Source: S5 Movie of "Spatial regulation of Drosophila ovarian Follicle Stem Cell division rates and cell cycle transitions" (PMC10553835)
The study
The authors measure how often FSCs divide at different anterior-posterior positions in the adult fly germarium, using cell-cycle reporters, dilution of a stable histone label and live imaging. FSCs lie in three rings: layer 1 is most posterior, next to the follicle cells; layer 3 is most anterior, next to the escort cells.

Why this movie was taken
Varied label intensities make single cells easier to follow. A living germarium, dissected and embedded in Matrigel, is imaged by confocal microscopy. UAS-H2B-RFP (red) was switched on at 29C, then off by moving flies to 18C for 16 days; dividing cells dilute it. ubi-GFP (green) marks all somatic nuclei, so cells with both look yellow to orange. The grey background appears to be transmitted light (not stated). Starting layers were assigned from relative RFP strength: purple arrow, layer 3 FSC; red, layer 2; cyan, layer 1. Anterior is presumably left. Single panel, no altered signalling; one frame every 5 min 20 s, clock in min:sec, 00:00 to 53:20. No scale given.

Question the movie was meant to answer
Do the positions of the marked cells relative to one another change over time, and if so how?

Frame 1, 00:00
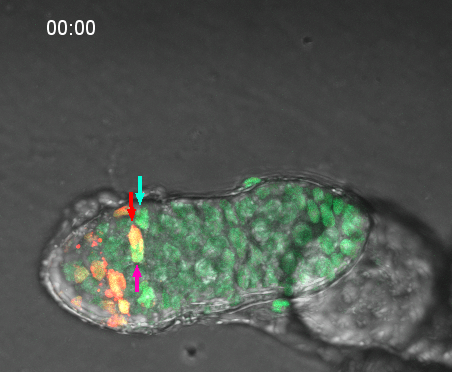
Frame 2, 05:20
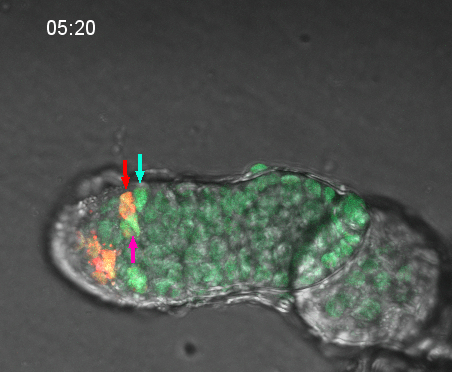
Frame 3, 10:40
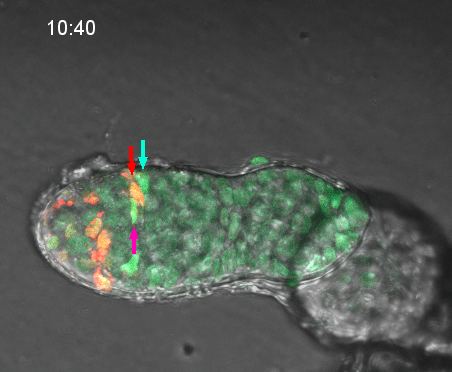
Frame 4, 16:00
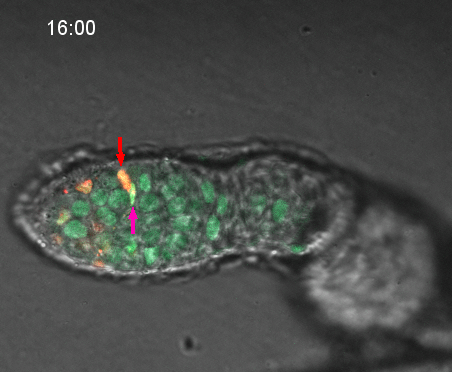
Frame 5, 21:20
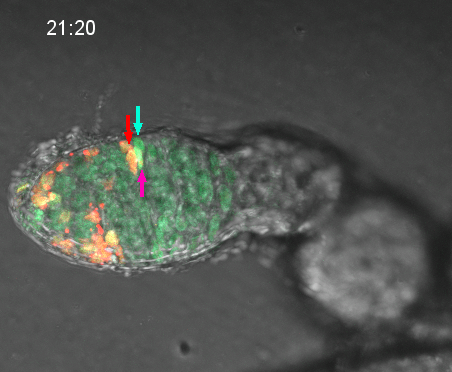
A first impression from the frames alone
The apparent RFP:GFP ratio of the tracked nuclei fluctuates, so identity may not be secure throughout. Seen: the layer 3 nucleus looks nearly GFP-only at 10:40, mixed at 16:00, greener at 21:20, mixed again with an RFP-richer inner part at 26:40, and almost RFP-free at 53:20. The layer 2 nucleus looks more GFP-rich at 00:00 than in most later frames. Established: with expression off and no division, a stable histone label should keep a nearly constant ratio, and rises are not expected. Inference: overlapping nuclei, changing optical sections, or a neighbouring nucleus taking over the arrow at some time points. Large focus changes at 10:40-16:00, 16:00-21:20 and 21:20-26:40 are the likeliest places for an identity error, and the second of these is also when the pair reorients.

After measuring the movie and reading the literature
Stem cell's colour flicker probably reflects imaging changes
The one tracked stem cell's red-to-green colour varies about two-fold over 11 frames but stays between the colours of its two marked neighbours; shifting focal planes, overlap and a change in the red channel probably explain it, although a swap with another equally dim cell cannot be excluded.

The test that would settle identity, whole-nucleus RFP/GFP in raw 3D stacks with blinded re-tracking, cannot be run on this movie, and my control in S3 failed (19 of 97 frames tracked, with rising noise). What follows concerns one track in one germarium.

The first reader thought the colour of the tracked stem cell changed too much for its identity to be trusted. It does change, but less than it appears. The green display colour contains blue, which hides weak RFP. After unmixing, the nucleus is never GFP-only: RFP/GFP is 0.36-0.80 in 11 of 11 frames, against medians of 0.00-0.06 for posterior nuclei without label. It exceeds the layer 1 neighbour in 4 of 4 frames where that is marked (0.12-0.17), and lies below the layer 2 nucleus in 11 of 11. Clipping makes layer 2's own trend meaningless.

What moves the ratio? In frames 1 and 4 the mixed part is where the nucleus meets layer 2; from frame 5 an RFP-rich spot sits at its inner end. Sections shift: fluorescent area falls 60% between 10:40 and 16:00, and the paper's own S1 Fig says most FSCs span two z sections. The clearest step, 0.41 to 0.62 between 21:20 and 26:40, coincides with a 2.4-fold jump in red background noise.

That coincidence is seen; the cause is not tested. Against a simple gain change, posterior nuclei did not redden and orange pixels rose only 9%. Normalising to orange pixels did not flatten the trace. I therefore put an imaging cause at about 60%.

The ratio argues against a swap with the layer 1 cell, but does not secure the track. At 05:20 two lobes of similar ratio (0.42, 0.35) lie under the arrow, separated by a GFP trough at their inner ends. This is 1 of 11 frames and could be one folded nucleus. Other dim-RFP regions exist in every frame. A swap between equally dim nuclei would go unseen.

A side finding: layers were said to follow RFP strength, yet the layer 3 nucleus has less mean RFP than layer 2 in 11 of 11 frames, with clipping understating layer 2. The paper found 0 of 14 layer 3 cells beyond four-fold dilution at 12 days and 4 of 22 at 25 days, so a dim layer 3 cell at 16 days is possible; exact fold is unknown.

The paper gives no ratio trace for S5 and no S5 still. Tracking uncertainty in rotating tissue is known. What is new is only a quality check of this movie.

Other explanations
1. A similarly RFP-dim nucleus takes over the arrow, likeliest around frame 2-3 or 5-6: about 28%. For: two lobes of matching ratio in 1 of 11 frames; the spot at the inner end of the left lobe resembles that in frames 5-10, absent at frame 3; 2-7 other dim-RFP regions per frame elsewhere (ratios 0.21-1.25), though some may be edges of brighter nuclei; the step falls where the pair reorients. Against: the lobes join at the top and could be one folded nucleus; a display change falls at the same step. No swap was seen directly.

2. The cyan layer 1 cell becomes the purple-arrow cell after frame 5: about 7%. For: the cyan arrow is absent after frame 5, and the red channel changes at frame 6. Against: purple exceeds cyan in 4 of 4 shared frames; both are seen at frame 5 (0.41 and 0.17); reaching 0.62 needs 3.6-fold, more than the 2.4-fold noise change.

3. Real label change (new H2B-RFP, division, GFP loss): about 2%. No division of the marked nucleus was noticed; a 50% rise in stable label in 5 min is implausible (established knowledge).

About 3% is left for causes not listed.

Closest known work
PMC10553835 (opened): source; same cell and claim, no ratio over time. PMC6340703 (opened) is nearest on method: rotation and crowding make nuclear tracking uncertain (9 of 19 mouse embryos drift or rotate), solved by photoconverting H2B in single cells; different tissue, no label-ratio test. PMC7695452 (opened): same laboratory, refers to earlier work for FSC layer exchange and radial movement; no ratio test seen in the passages read. PMC11574361 (abstract only): sample movement and anisotropy limit tracking. Left as new: only a quality check of this one movie.

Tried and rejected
Simple R-B and G-B subtraction: hid weak RFP because green contains blue. Layer 2 ratio trend: clipped. Orange-pixel normalisation: no reduction in CV. S3 as a stable-ratio baseline: red noise rises over the movie and the track was lost (19 of 97 frames), so the 'no larger than in S3' argument of my first draft is withdrawn. Noise jump read as a pure 2.4-fold gain: rejected, signals rise far less. 2D order from hand-set centroids: purple is at +0, +4, -5, +8 px along the axis from layer 2 in frames 1-4, mainly interior to it, and +8 to +22 in frames 5-11; tilt makes this unreliable.

